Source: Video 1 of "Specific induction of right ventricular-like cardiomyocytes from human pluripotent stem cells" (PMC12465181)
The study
The authors turn human pluripotent stem cells into heart muscle cells by switching Wnt signalling on (CHIR99021) and then off (IWP2). They test whether adding insulin, or blocking BMP signalling, early in the protocol changes which type of heart progenitor and heart muscle cell forms.

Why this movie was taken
It is the control without insulin on day 0, to be compared with a second movie of cells given insulin that day. The cells come from a HES3 human embryonic stem cell line with two reporters: eGFP for NKX2-5 (general heart cell marker) and tdTomato for TBX5 (used to tell first from second heart field cells). The caption says day 16 of differentiation. The movie is a screen recording of a microscope's control software: image on the left, controls on the right. The highlighted buttons show a 10x objective and the channel in use: GFP in the first frame, phase contrast in the last. Other buttons are TxRed, RFP and TRANS. Light and exposure settings differ between channels. The round areas are not identified. No clock or scale bar is visible; playback speed is not stated.

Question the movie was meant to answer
Which reporter signals can be seen in control cells at this stage, and do the cells move?

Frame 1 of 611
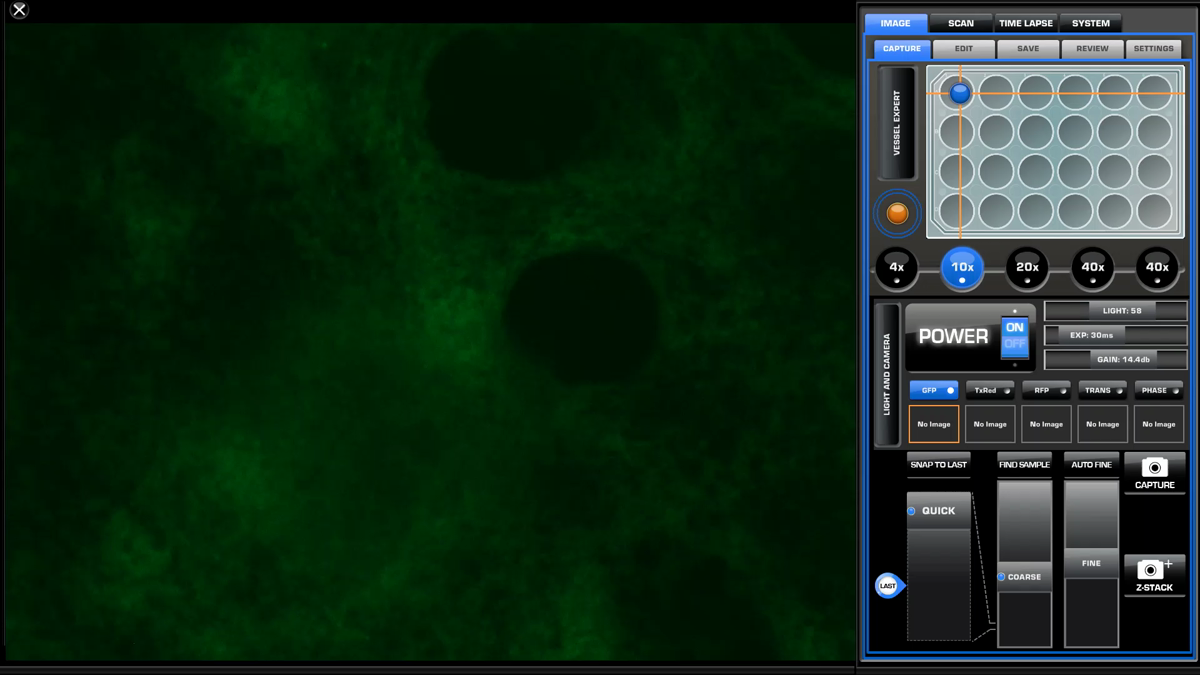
This culture is a sheet of cells derived from human embryonic stem cells, 16 days after a pulse of Wnt signalling pushed them toward mesoderm and Wnt inhibition then released that mesoderm to become heart. Cells that commit switch on NKX2-5, a core cardiac transcription factor, and with it eGFP; TBX5, reported by tdTomato, is typical of first heart field progenitors and their left ventricular and atrial descendants. Heart muscle cells of this age normally couple through gap junctions and beat as a sheet, each action potential releasing calcium that drives the sarcomeres. These control cells had no insulin on day 0, so the recording asks which reporters they carry and whether they contract.

In the GFP channel, NKX2-5 reporter signal spreads through most of the sheet but unevenly: brighter clusters, including one beside the central round area, grade into dim regions, and faint strands suggest elongated, interlaced cells. Cardiac commitment is therefore probably patchy, though sheet thickness, focus and some autofluorescence could add to the pattern. The two round areas nearly lack signal; they could be gaps in the sheet or domes of NKX2-5-negative cells, which phase contrast may help distinguish. TBX5 and beating cannot be judged from this single GFP image.

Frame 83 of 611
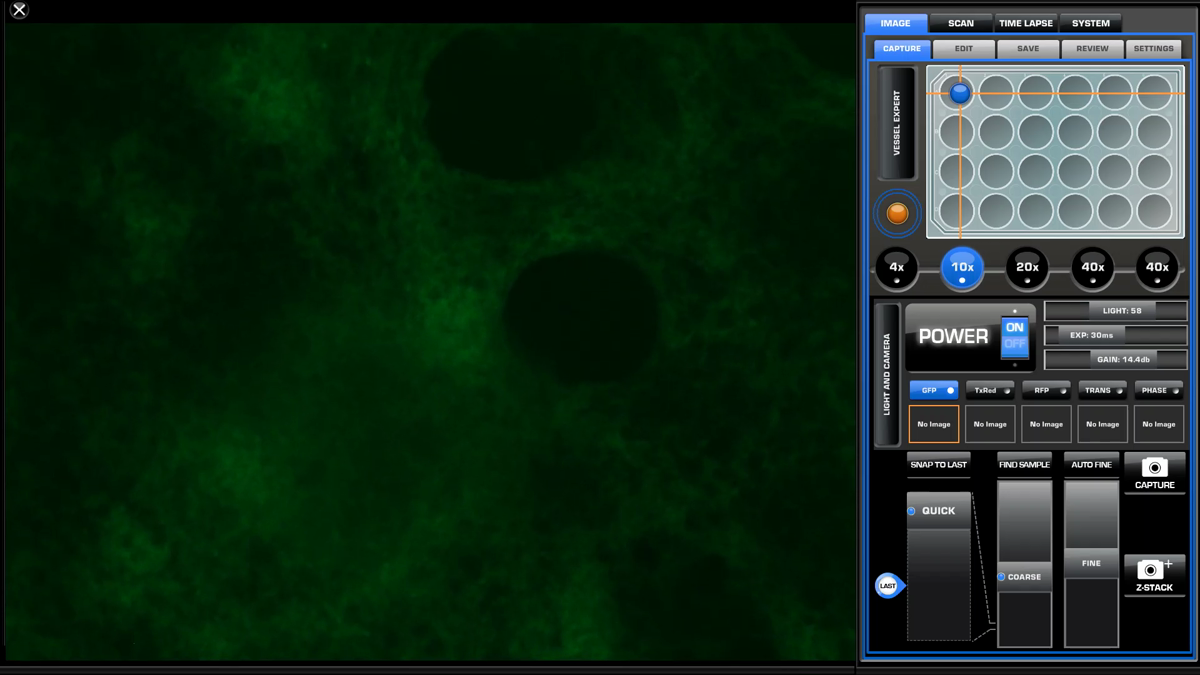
The NKX2-5-positive sheet is beating: the tissue is tugged rapidly in one direction, springs back past its resting place and then settles more slowly, with tugs near frames 13, 47 and 75. This regular, elastic cycle, about 32 frames long, is what electrically coupled heart muscle does when a spontaneous action potential releases calcium and drives the sarcomeres of many cells together. Frame 83 falls inside the third beat, with the tissue still pulled over. The swing reaches about 3–4% of the central round area's width and is several times smaller in the sheet on the far side of the round areas, so a broad part of the culture moves while the rest is more firmly held or less contractile.

Between beats the clusters return to the same places, so the movement is contraction and not migration or spreading. The eGFP keeps its pattern and level because the reporter lasts for hours to days and marks cardiac identity; it does not flash with each calcium transient as a calcium dye would. The same cells that carry the marker are therefore also seen moving, although some may be pulled passively by their neighbours. TBX5 has still not been examined, since the view stays in GFP.

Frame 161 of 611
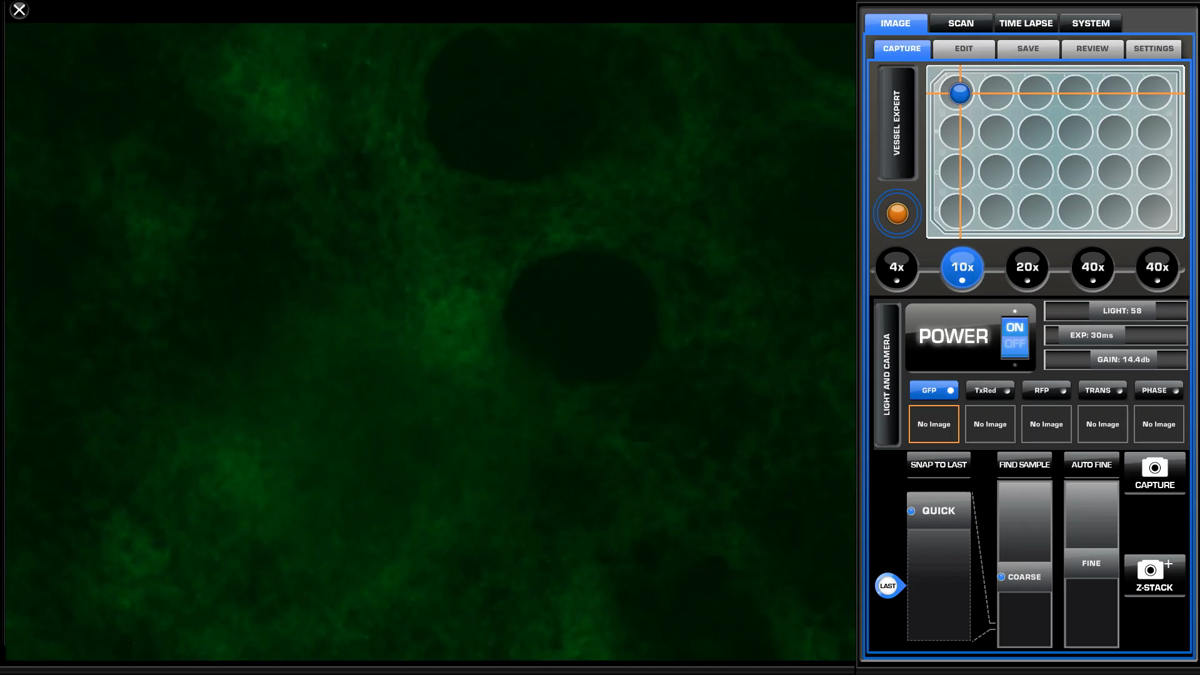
The NKX2-5-positive sheet keeps beating at the same pace: it recovers from the beat under way at frame 83, then is tugged again near frames 111 and 143, each time swinging back and settling. By frame 161 it is in the slower part of its return from the latest beat. Five beats since the start, about 32 frames apart, point to a steady spontaneous pacemaker that reaches much of this tissue. In other human stem cell-derived heart muscle sheets, one spontaneous excitation spreads through the sheet, and relaxation has a fast and then a slow phase (PMC7511828), which would fit this quick recoil and slow settling.

The resting positions of the clusters and the outlines of the round areas do not drift from beat to beat, so the cells are anchored and are not migrating. The steady signal suggests that eGFP is not bleaching appreciably, with the clusters losing only 1–2%, and that the uneven pattern is a stable feature of the culture. It probably reflects local differences in cardiac commitment or cell layering. With the view still in GFP there is no evidence yet about TBX5.

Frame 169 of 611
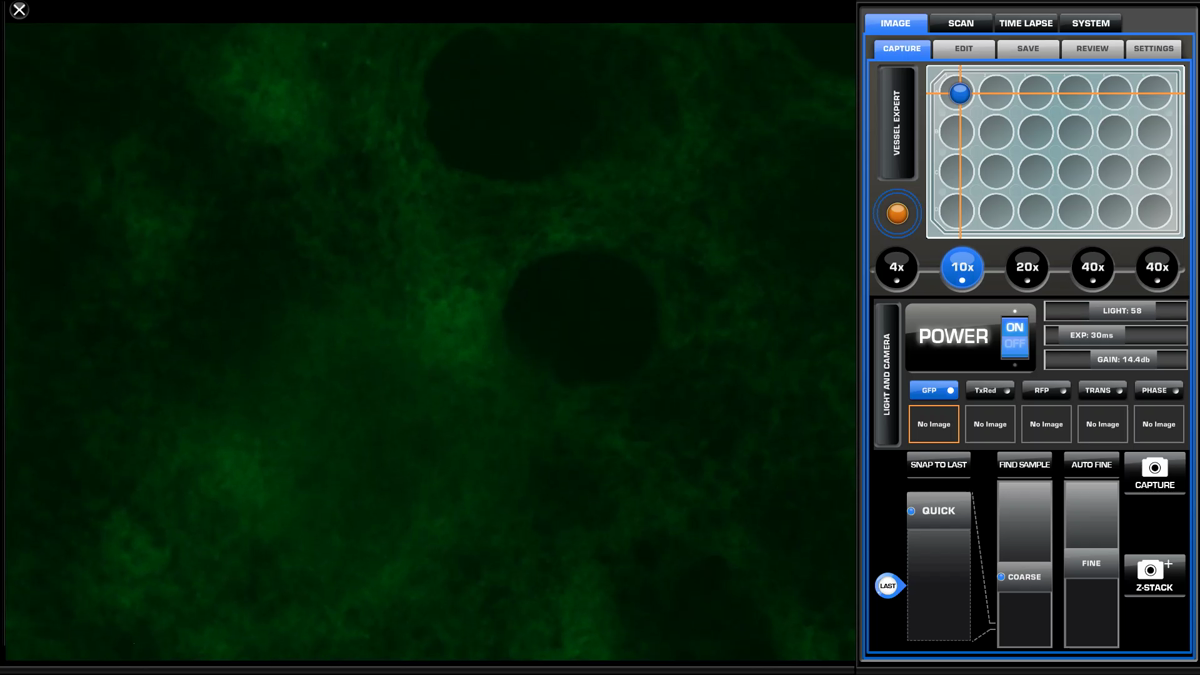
The NKX2-5-positive sheet is relaxing: over these eight frames its most mobile part drifts slowly back the last small distance to its resting position, completing the beat that began near frame 143. The shift is under 1% of the central round area's width and runs in one consistent direction, which is why it shows mainly as a slight change in the fine texture of the lower clusters, while the round areas keep their outlines.

This interval covers only about a quarter of the 32-frame beat cycle, so it catches a single phase and not a full contraction. Slow settling after a fast recoil is expected as calcium is pumped back into the sarcoplasmic reticulum, cross-bridges let go and the stretched sheet recovers its shape, though calcium is not imaged here. The stable eGFP supports cardiac commitment in these cells, and the rhythmic motion now adds that the tissue containing them works mechanically. TBX5 has not yet been imaged.

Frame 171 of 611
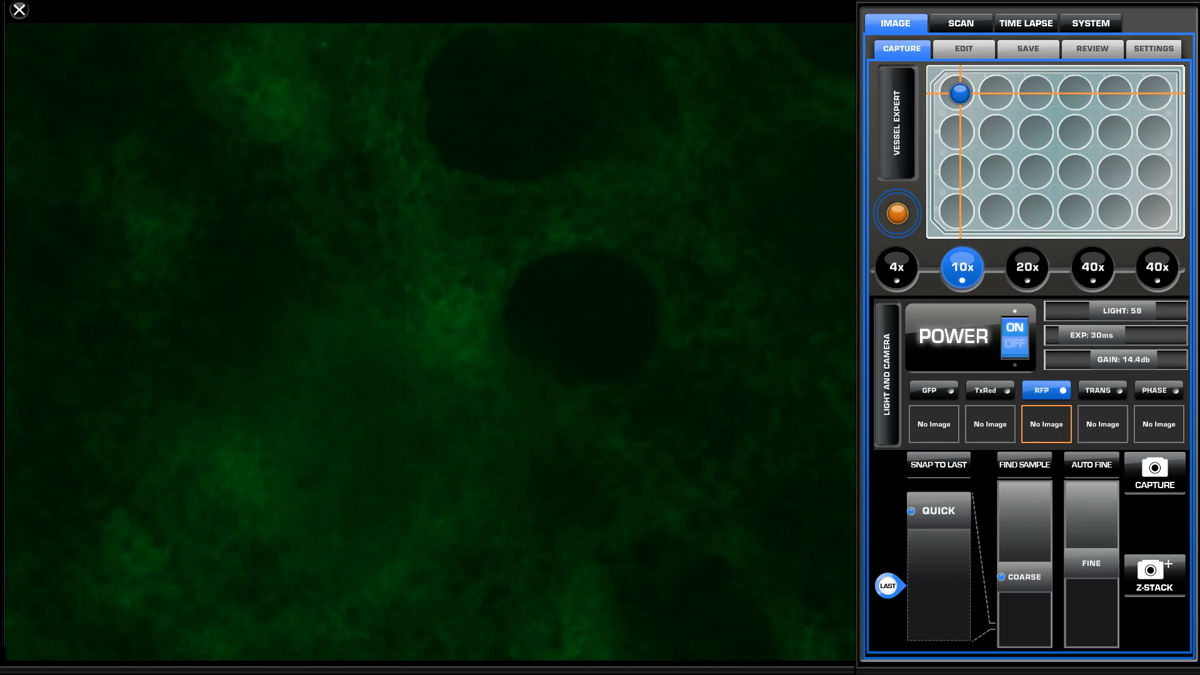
The NKX2-5-positive sheet is essentially at rest between beats over these two frames: its clusters, dim regions and signal-poor round areas match the previous image in place and brightness. At the earlier pace the next tug would be due within the next several frames. The operator has just selected the RFP channel, where the TBX5 tdTomato reporter should be read, but the picture and exposure settings are still those of GFP. The display has probably not caught up, so this pattern should still be read as NKX2-5 eGFP and not as TBX5.

The next channel can begin to separate cardiac identities. Known first heart field derivatives usually express TBX5 together with NKX2-5, so tdTomato in the same clusters would favour that origin. NKX2-5-positive clusters with little tdTomato would fit a second heart field-like identity, although low TBX5 alone would not prove it, and weak signal could also reflect the RFP light and exposure settings.

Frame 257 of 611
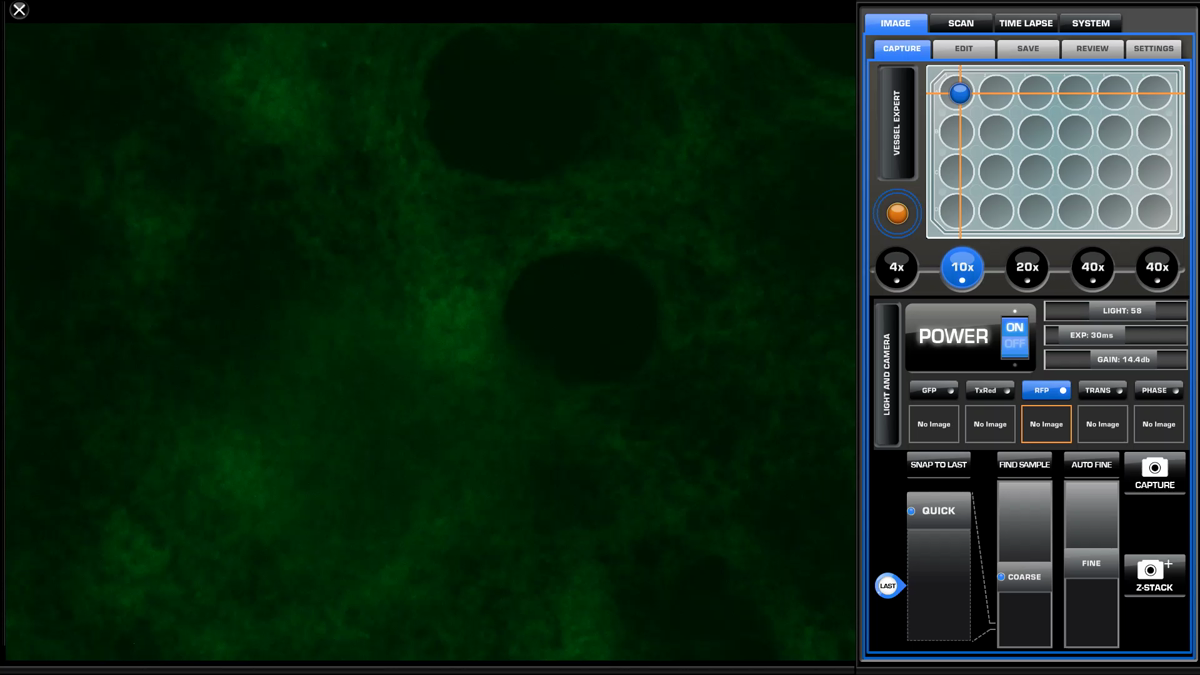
The NKX2-5-positive sheet shows no biological change: the same clusters, dim regions and signal-poor round areas persist at the same brightness and in exactly the same places. Although RFP remains selected, the same eGFP pattern and GFP-like exposure settings are still displayed, so this is a held GFP view. It should not be taken as tdTomato, and it says nothing about whether TBX5 is present in these cells.

The stillness itself supports a held view. At the earlier pace the sheet should have beaten two or three times in these 86 frames, yet all motion ends within a frame or two of the channel selection. Heart muscle could pause, but a pause at just that moment, with even the fine texture frozen, is much less likely than a display that has stopped updating. The rhythm therefore probably continues unseen, and first versus second heart field identity stays open until a genuine RFP image appears.

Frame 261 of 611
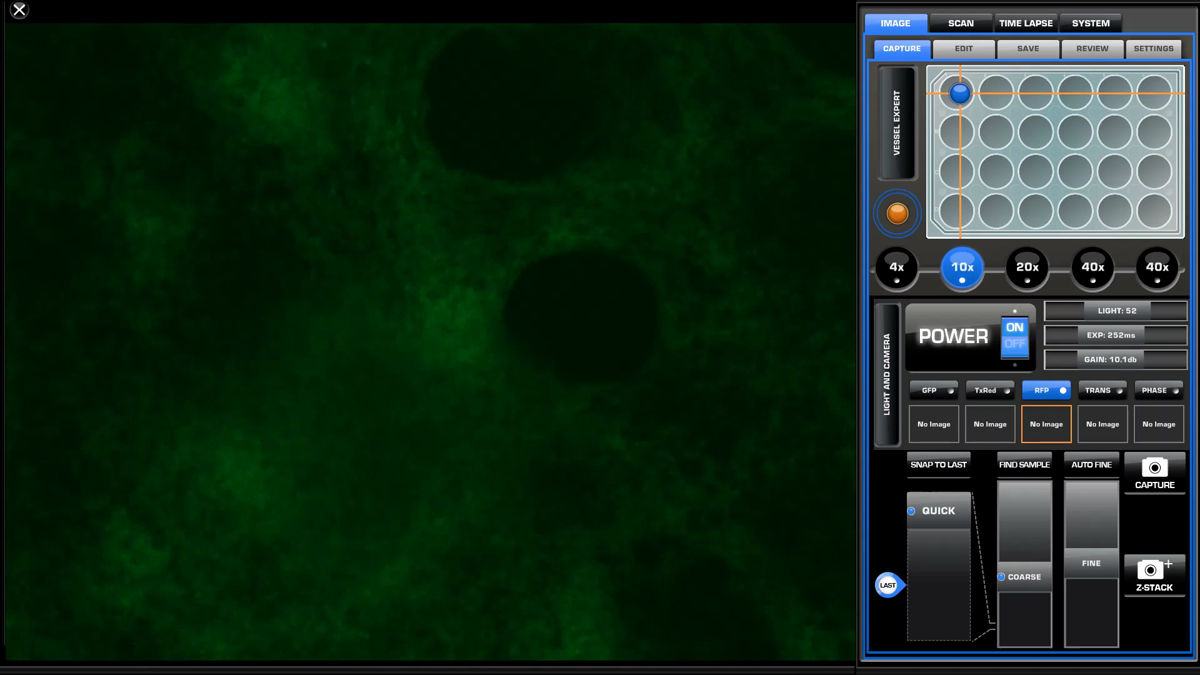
The NKX2-5-positive sheet shows no biological change over these four frames: its clusters, dim regions and signal-poor round areas are identical in place and brightness. The light, exposure and gain settings have now switched, with exposure rising from 30 to 252 ms, yet the eGFP pattern has not brightened or dimmed. This supports the earlier reading that the view is a held GFP image, so the cells' TBX5 status is still unseen and their stillness says nothing about beating.

The new settings affect how the next image can be read. The roughly eightfold longer exposure, only partly offset by lower gain, should help reveal weak tdTomato, but its brightness cannot be compared directly with eGFP to infer how much TBX5 the cells make relative to NKX2-5. An exposure of a quarter second could also blur the fast shortening phase of a heart muscle beat, so small contractions may be harder to see in RFP.

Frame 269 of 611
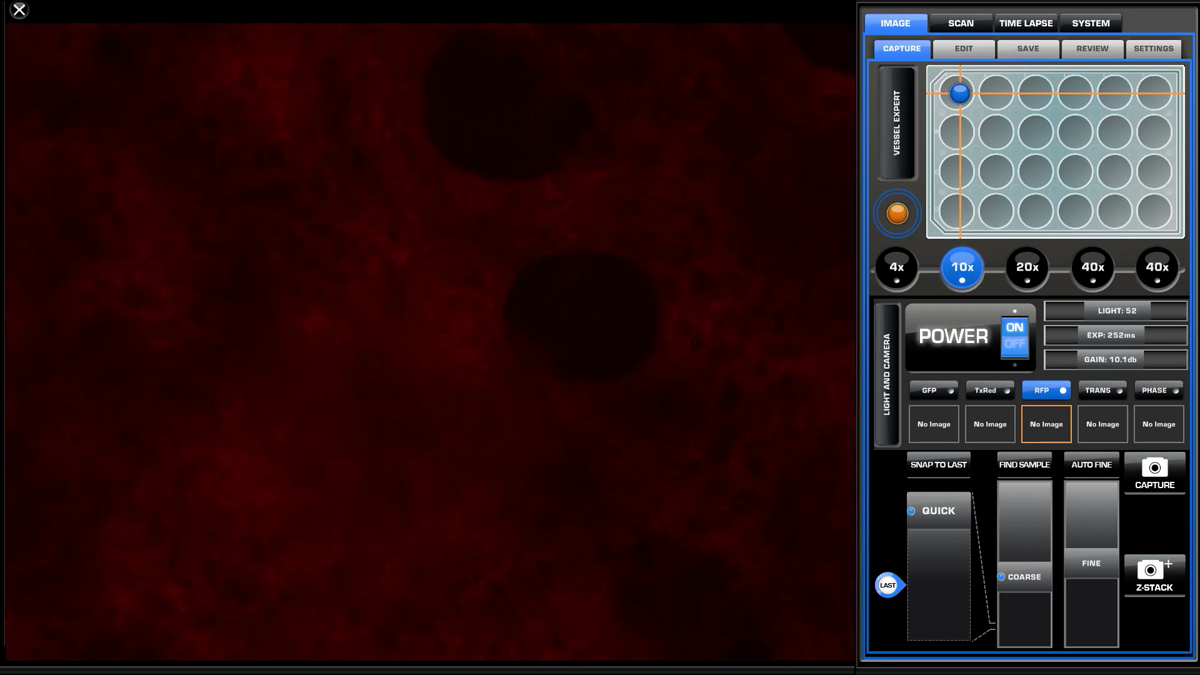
The sheet now gives its first genuine RFP image, and its cells show a weak, widespread signal that probably includes TBX5 tdTomato. The abrupt change of pattern comes from the channel switch, not from cells turning TBX5 on, and supports the reading that the earlier view was held eGFP.

The signal follows the NKX2-5 pattern closely but is more even. The clusters that were brightest in eGFP, including the one beside the central round area, are among the brightest here too, at about twice the typical sheet signal, compared with three to four times in eGFP. Regions that were nearly dark in eGFP, such as the dim area between the clusters, still give clear RFP-channel signal. Simple eGFP bleed-through would not fill in those regions, so NKX2-5 and TBX5 levels may vary partly independently. Thick or layered tissue would brighten both channels together, however, and autofluorescence could supply much of so faint a signal at this long exposure. Some cells may carry both reporters, as first heart field derivatives do. The round areas are dark in both channels, consistent with gaps or reporter-negative cells. One new image cannot show whether the earlier rhythm continues.

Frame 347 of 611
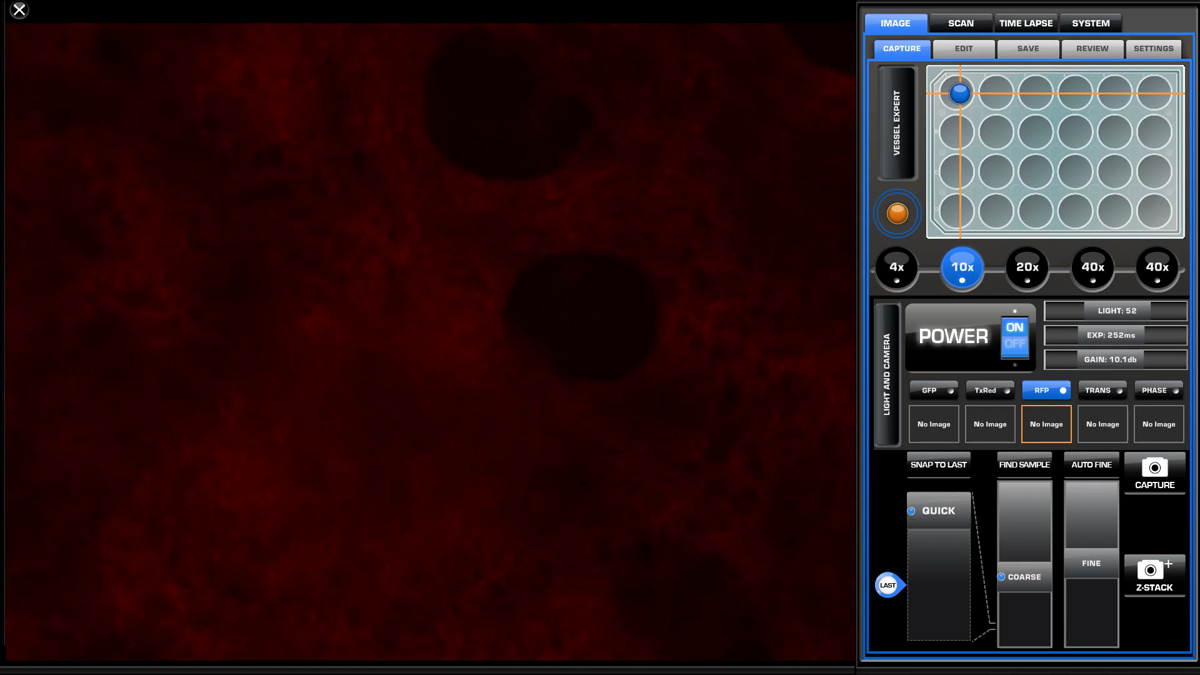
The sheet is still beating, now seen through its RFP-channel signal: the tissue is tugged over near frames 277 and 311 and each time swings back and settles, ending this interval close to rest. The spacing, roughly 34 frames, matches the pace seen in GFP, so the rhythm carried on through the held view. The picture refreshes about every eight frames, in steps that fit back-to-back 252 ms exposures. Each beat therefore spans about four exposures, or a little over one second, which is an ordinary spontaneous rate for human stem cell-derived heart muscle. The long exposure blurs the fast phase, so the swing looks smaller than in GFP.

The weak, widespread signal itself does not change, so the cells show no measurable gain or loss of TBX5 reporter. This is expected, because tdTomato is a stable protein whose level normally shifts over hours to days. The same faint strands and patches recur and move with the tissue, which ties the signal to the cells and not to camera noise. That does not separate tdTomato from autofluorescence, so TBX5 expression remains probable but unproven, and co-expression with NKX2-5 cannot be assigned cell by cell.

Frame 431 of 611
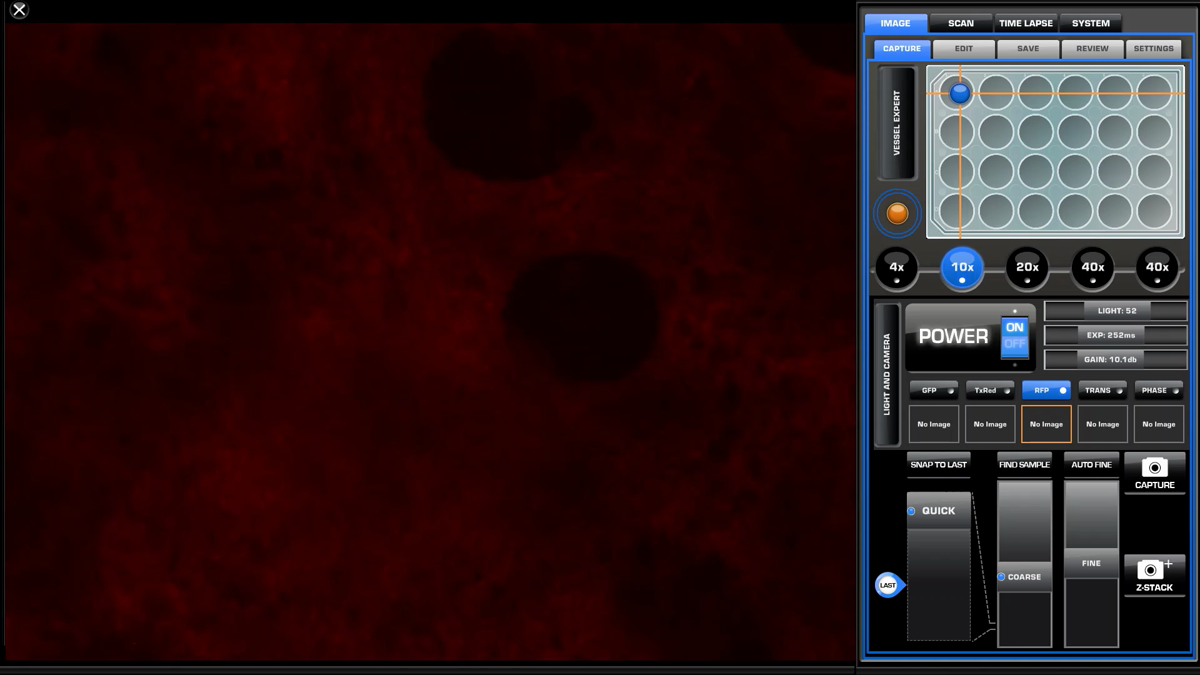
The sheet beats three more times, with tugs near frames 349, 379 and 417, and by frame 431 it is settling back from the last of them. The spacing stays at 30 to 38 frames, so the pacemaker remains regular within the coarse refresh of this channel. The largest motion is again in the broad part of the sheet to one side of the gap-like round areas, including the patch where an NKX2-5 cluster also lies. The softening and return of texture there is the tissue being pulled and released during each long exposure.

The RFP-channel signal keeps the same strands and patches with no lasting change in brightness. The cells therefore show no measurable gain or loss of TBX5 reporter, and the signal is not bleaching appreciably. Known tdTomato is fairly photostable, so this fits a real reporter, but steady autofluorescence would look the same and TBX5 expression stays probable, not proven. The round, signal-poor areas keep their outlines, and the tissue shows no net migration or sustained shortening.

